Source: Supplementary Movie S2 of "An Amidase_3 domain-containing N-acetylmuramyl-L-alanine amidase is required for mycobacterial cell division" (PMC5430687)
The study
The authors delete the gene for Ami1 (MSMEG_6281), a predicted cell wall enzyme (an amidase that cuts the bond between the sugar strand and the stem peptide of peptidoglycan), in the rod-shaped bacterium Mycobacterium smegmatis, and test what the enzyme does in growth and division. Wild-type mycobacteria lengthen at their poles and then divide.

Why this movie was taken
It follows live Δami1 mutant cells over time, for comparison with a separate movie of the wild type. The bacteria grow in Middlebrook 7H9 medium flowing through a microfluidic device and are imaged with a 100x objective. There is one panel and no fluorescent marker is described: bacteria appear dark on a grey background. The paper gives an interval of 10 or 15 min for its time-lapses, without saying which applies here. The red clock, read as hours:minutes, runs from 00:00 to 18:10. Red scale bar 5 µm.

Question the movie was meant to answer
How do cells without Ami1 grow and divide over time, where on the cell does growth take place, and what shapes do the cells and their descendants take?

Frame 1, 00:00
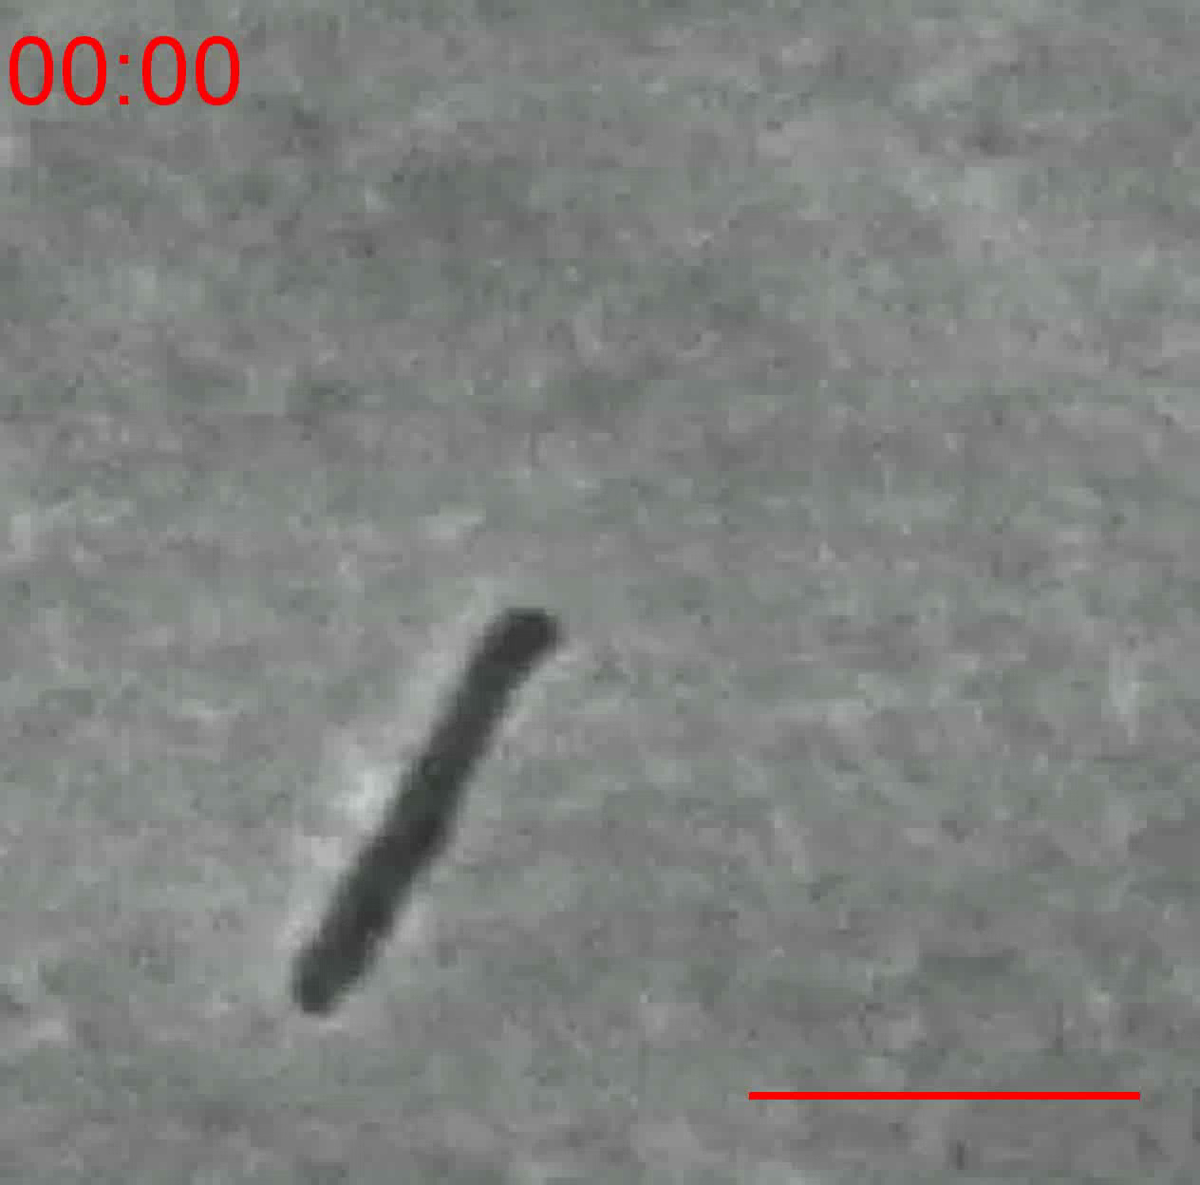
A single *M. smegmatis* cell lacking Ami1 starts the experiment as an almost normal-looking rod, about 5.5–6 µm long and under 1 µm wide, without branches. Its shape is held by a peptidoglycan mesh under turgor, which in mycobacteria is bonded to arabinogalactan and an outer mycolic acid layer. Wild-type mycobacteria insert new wall near the poles, usually faster at the old pole, while the side walls stay largely inert. To divide, they build a septum near mid-cell; hydrolases work on the shared peptidoglycan, and in *M. smegmatis* the sisters then part in a mechanical snap of about 10 ms, usually hinged into a V but sometimes staying in line (PMC4999543). Each septal face becomes a new pole. Amidases such as Ami1 are expected to help by stripping stem peptides, and with them the cross-links, from the sugar strands. The movie therefore tests whether daughters without it still separate, and whether growth stays at the poles.

The cell is evenly dark and intact, with no sign of lysis. It bends slightly near one pole and swells slightly, with a faint angle in its outline, just off mid-cell. That swelling could be an old division scar, a site of future septation or an early wall irregularity; one unlabelled frame cannot separate these, or show whether a septum is already present inside.

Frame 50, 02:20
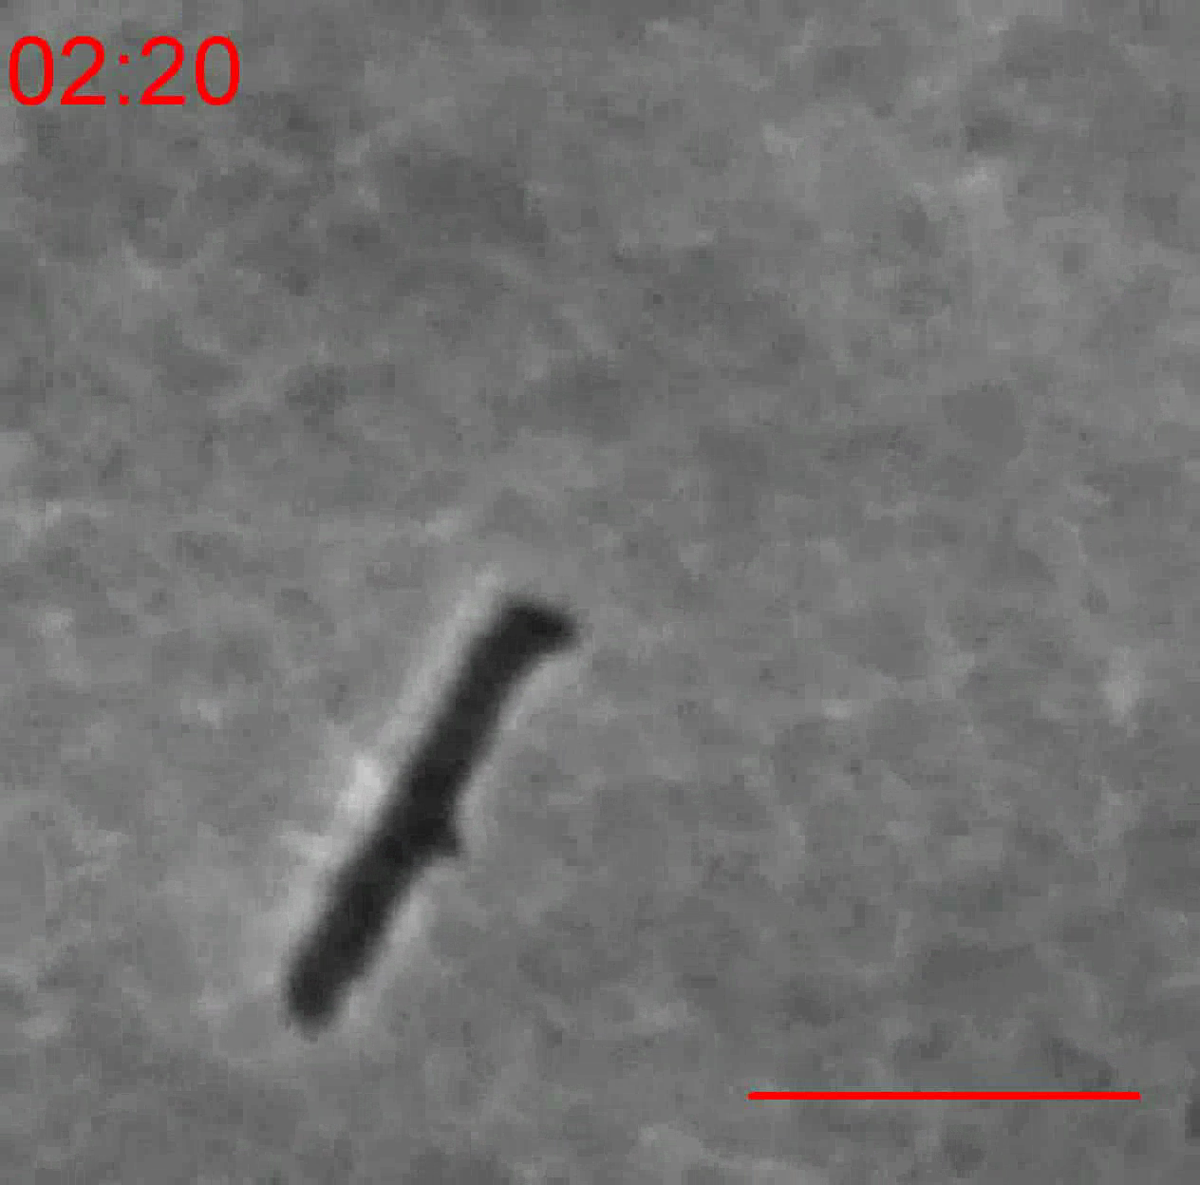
The mutant has started building wall at an extra site on its side. The slight swelling just off mid-cell gradually sharpens into a pointed bud, small by about 00:40 and a few tenths of a micrometre long by 02:20. It stays at the same place on one flank, so this looks like local growth rather than general swelling, which favours the earlier idea of a growth or division site over an inert scar.

In mycobacteria, Wag31 (DivIVA) normally gathers the elongation machinery at the poles. Here that machinery has probably assembled on the side wall. One possibility is that an uncleaved septum lies there and a new pole is growing out sideways; a local weak spot yielding to turgor could also start it. No septum is visible, and the daughters, if any, have not separated.

The existing poles extend only slightly, with the bent one hooking further. The cell gains only about 0.3–0.4 µm overall, little for a species that typically doubles in about three hours.

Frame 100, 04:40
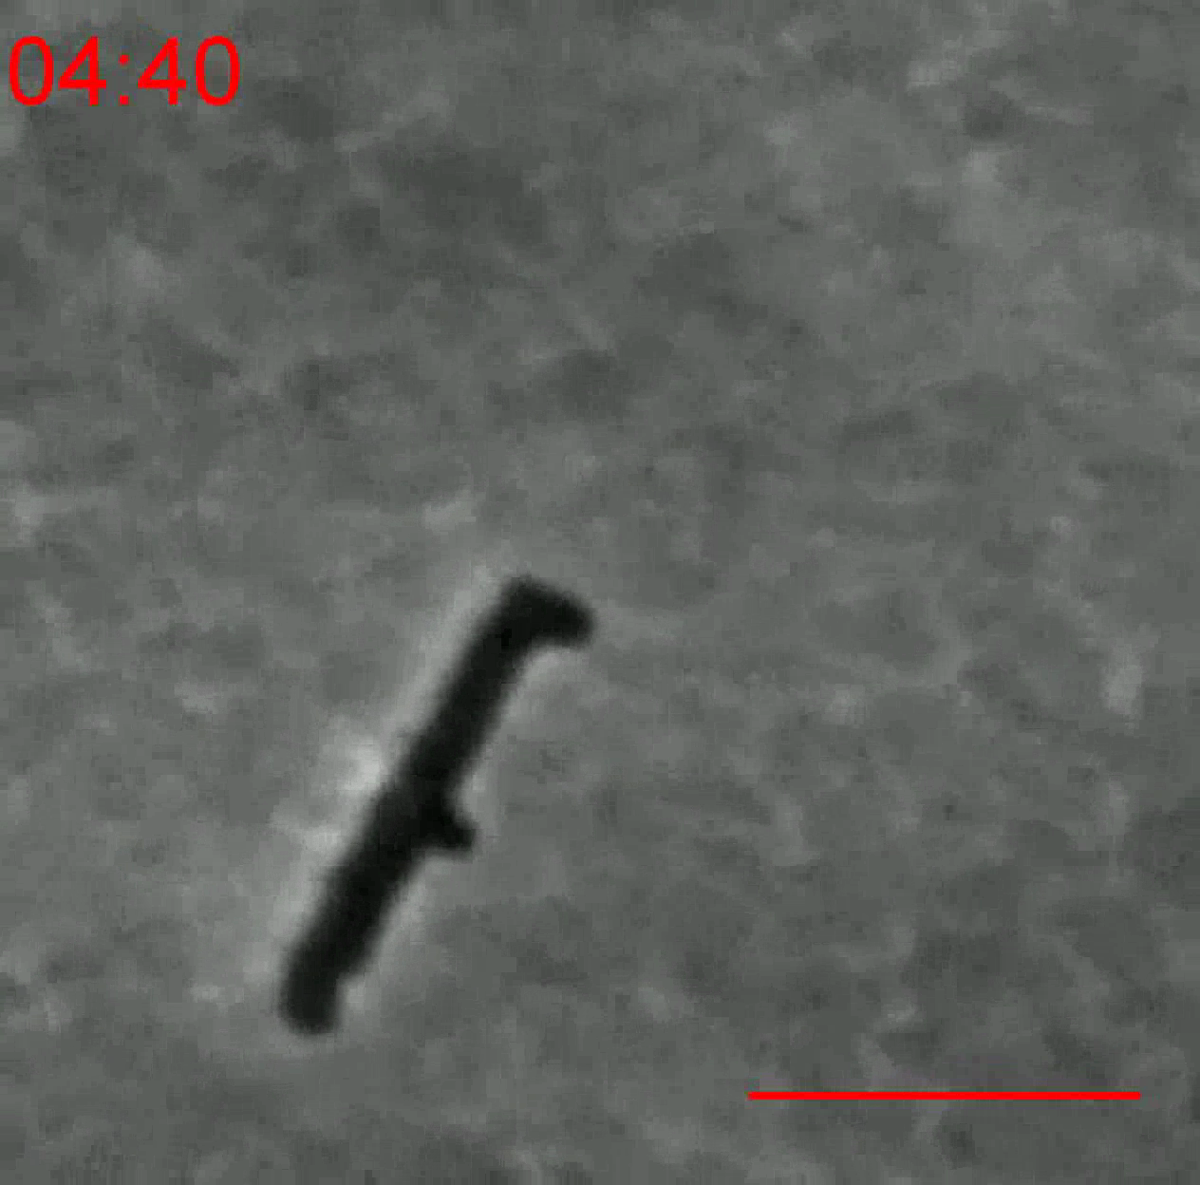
The mutant keeps building at its side-wall site, and the outgrowth is becoming a stubby branch. It changes gradually from a pointed bud into a blunt knob about half a micrometre long, still joined to the same flank. A rounded, directed tip fits a small ectopic pole better than a weak wall ballooning under turgor, though only a wall-synthesis label or tagged Wag31 could prove it.

Both original poles remain at least weakly active. The hooked pole lengthens slightly along its bent axis, and the opposite pole extends a little and begins to kink. The main axis gains only about 0.3–0.5 µm in over two hours, so growth remains slow, whether from Ami1 loss or a lag after loading into the device.

The cell has neither divided nor visibly constricted by 04:40. An uncleaved septum at the branch base remains possible, but its contents are unresolved here. The cell has darkened more than its background, but a focus or display change could do this too, so neither denser cytoplasm nor slight thickening can be read from it.

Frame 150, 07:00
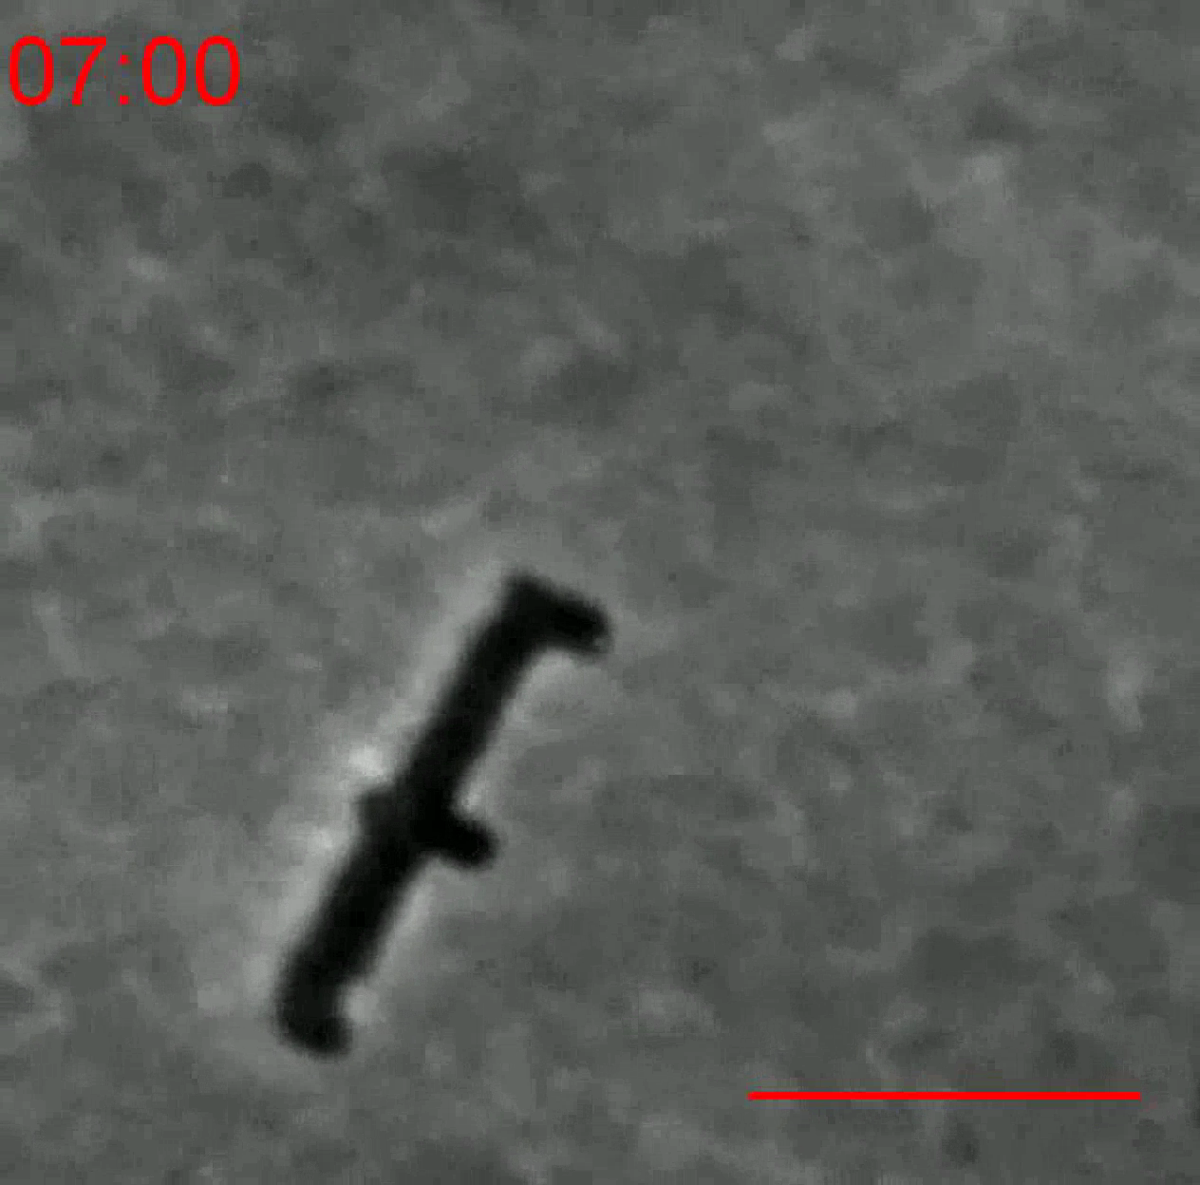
The mutant has now opened a fourth growth site, on the flank opposite its branch. A shallow shoulder there sharpens from about 05:20 into a small bump that persists to 07:00. Because it lies almost level with the branch base, the two outgrowths probably share an origin at a division site. Two daughters may already be compartmentalised there, each pushing a new pole out sideways; others report that *M. smegmatis* without this enzyme forms multiseptate, branching chains (PMC7064781). Whether their shared wall is cut is not shown. The trunk stays straight through the site, without the hinge that sisters make in the companion wild-type movie, but *M. smegmatis* sisters can also part while staying in line (PMC4999543). A ring of misplaced elongation machinery in a single undivided cell would look similar, and no septum or constriction is visible.

The first branch gains roughly 0.3 µm while keeping a rounded tip and steady width, as expected of a pole. Both original poles extend by a similar amount, and the previously kinked one now turns toward the branch side. The flank between branch and hooked pole does not measurably lengthen, so the side wall remains largely inert and growth stays tip-like, only at extra places. Extension is still slow, and nothing has come away after seven hours.

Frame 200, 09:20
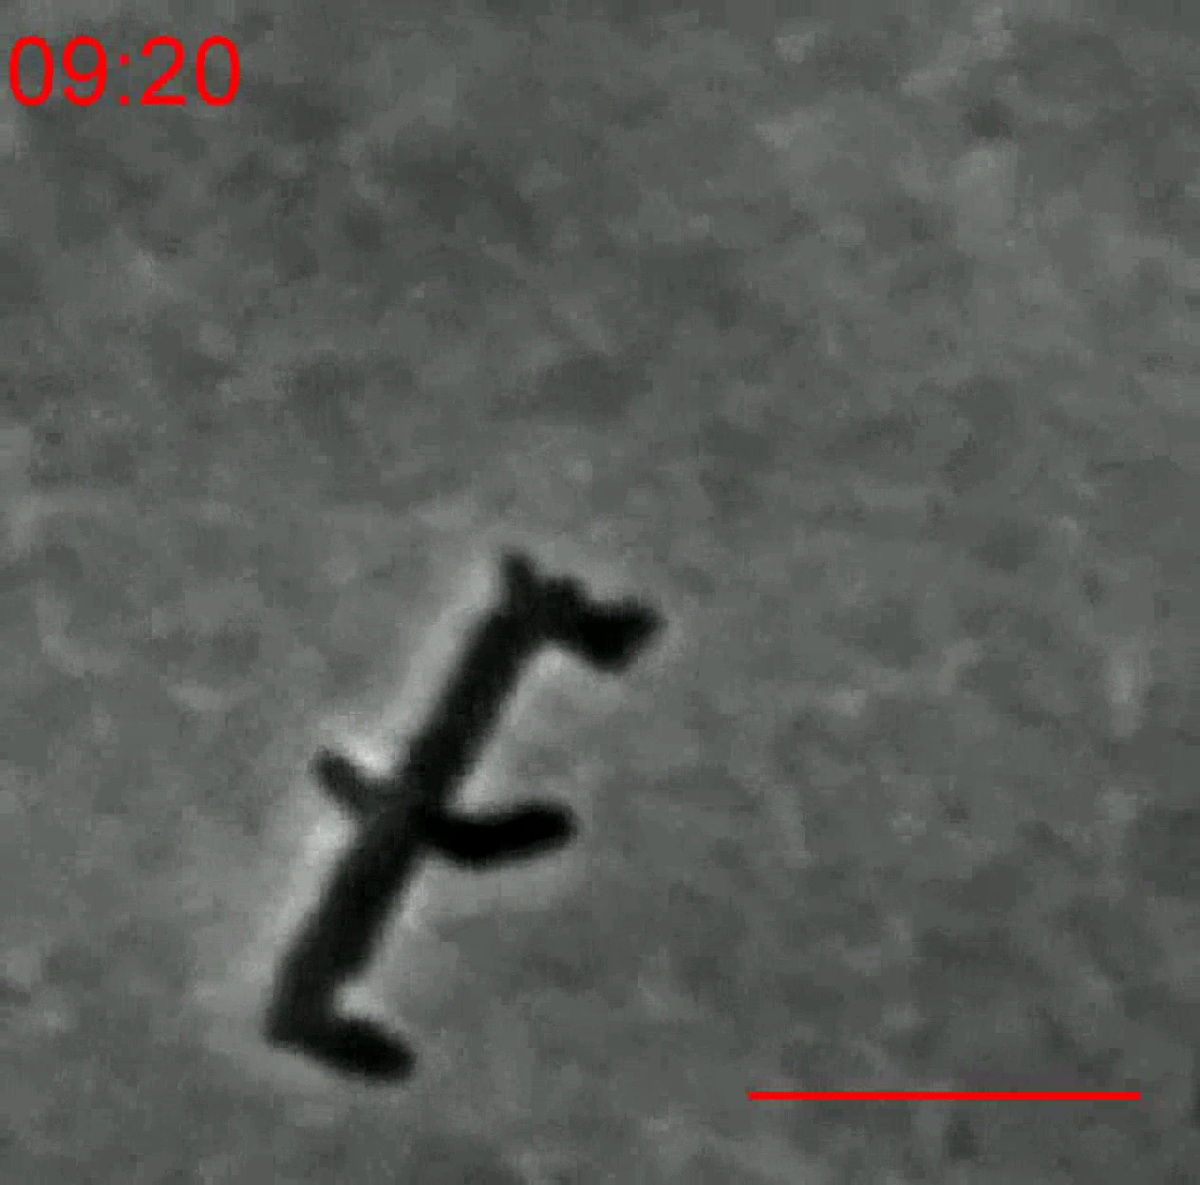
The mutant's growth accelerates sharply and is concentrated at its tips. The older side branch more than doubles in length, from about 0.7 to 1.8 µm, and curves as it extends. The opposite bud changes little until about 08:30, then lengthens into a thinner, paler branch about 1 µm long. Together the tips add around 3 µm in just over two hours, so the earlier slowness was probably at least partly a lag rather than a fixed defect in wall synthesis.

The near-cylindrical branches fit working ectopic poles, probably with their own Wag31-organised elongation machinery. One original pole extends almost 1 µm beyond its kink; the hooked pole also advances, and its blunt end becomes lopsided. A small spike emerges at its elbow, and by about 09:10 a second, lower bump rises next to it on the outer side of the hooked arm. New growth sites are therefore no longer confined to mid-cell, and an uncleaved central septum cannot readily explain them all.

The trunk between elbow and branches barely lengthens, so old side wall stays mostly inert. No daughter separates.

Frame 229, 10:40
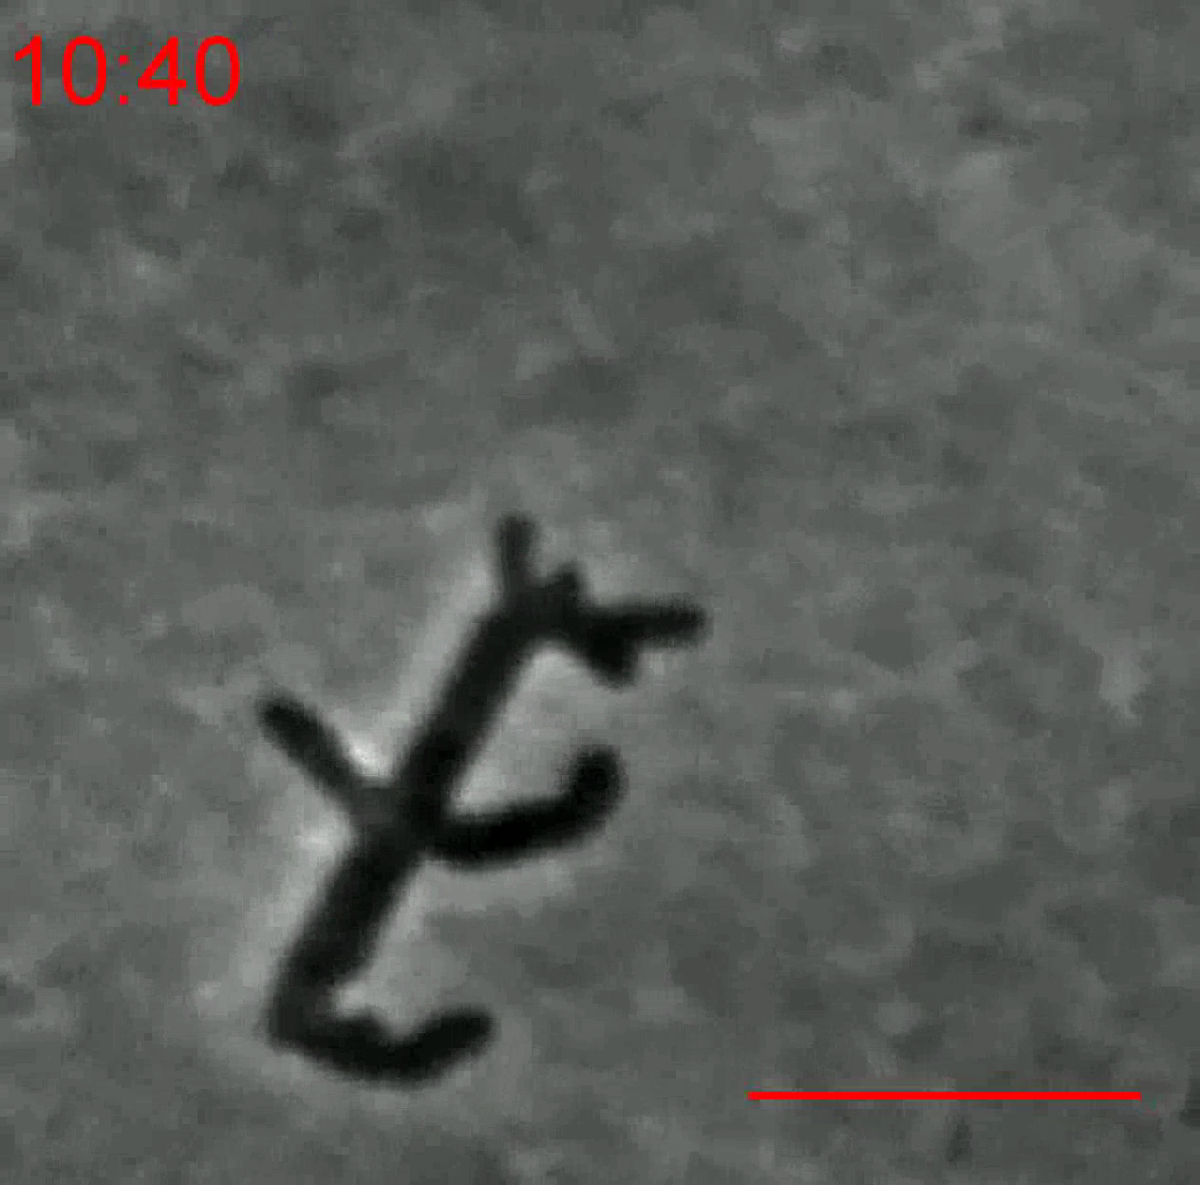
The mutant is now elongating from at least five tips at once without visibly dividing. Together they add roughly 4 µm in 80 minutes, faster than in the previous interval. The kinked pole and both central branches each gain about 1 µm, the hooked pole about 0.6 µm, and the elbow spike about 0.4 µm, becoming a short, slim branch. The paler branch no longer lags, so ectopic tips can match an original pole.

The hooked pole grows from only part of its blunt end: a narrow process extends while the neighbouring lobe barely advances. Its elongation machinery has probably narrowed or split into smaller patches.

The older branch and the kinked pole both turn as they lengthen, most sharply in the branch after about 10:10. Their older segments keep their shape, so lopsided wall insertion at the tip is likely, though surface contact or flow could contribute. The trunk stays unchanged in length, confirming tip growth. Internal septa cannot be excluded.

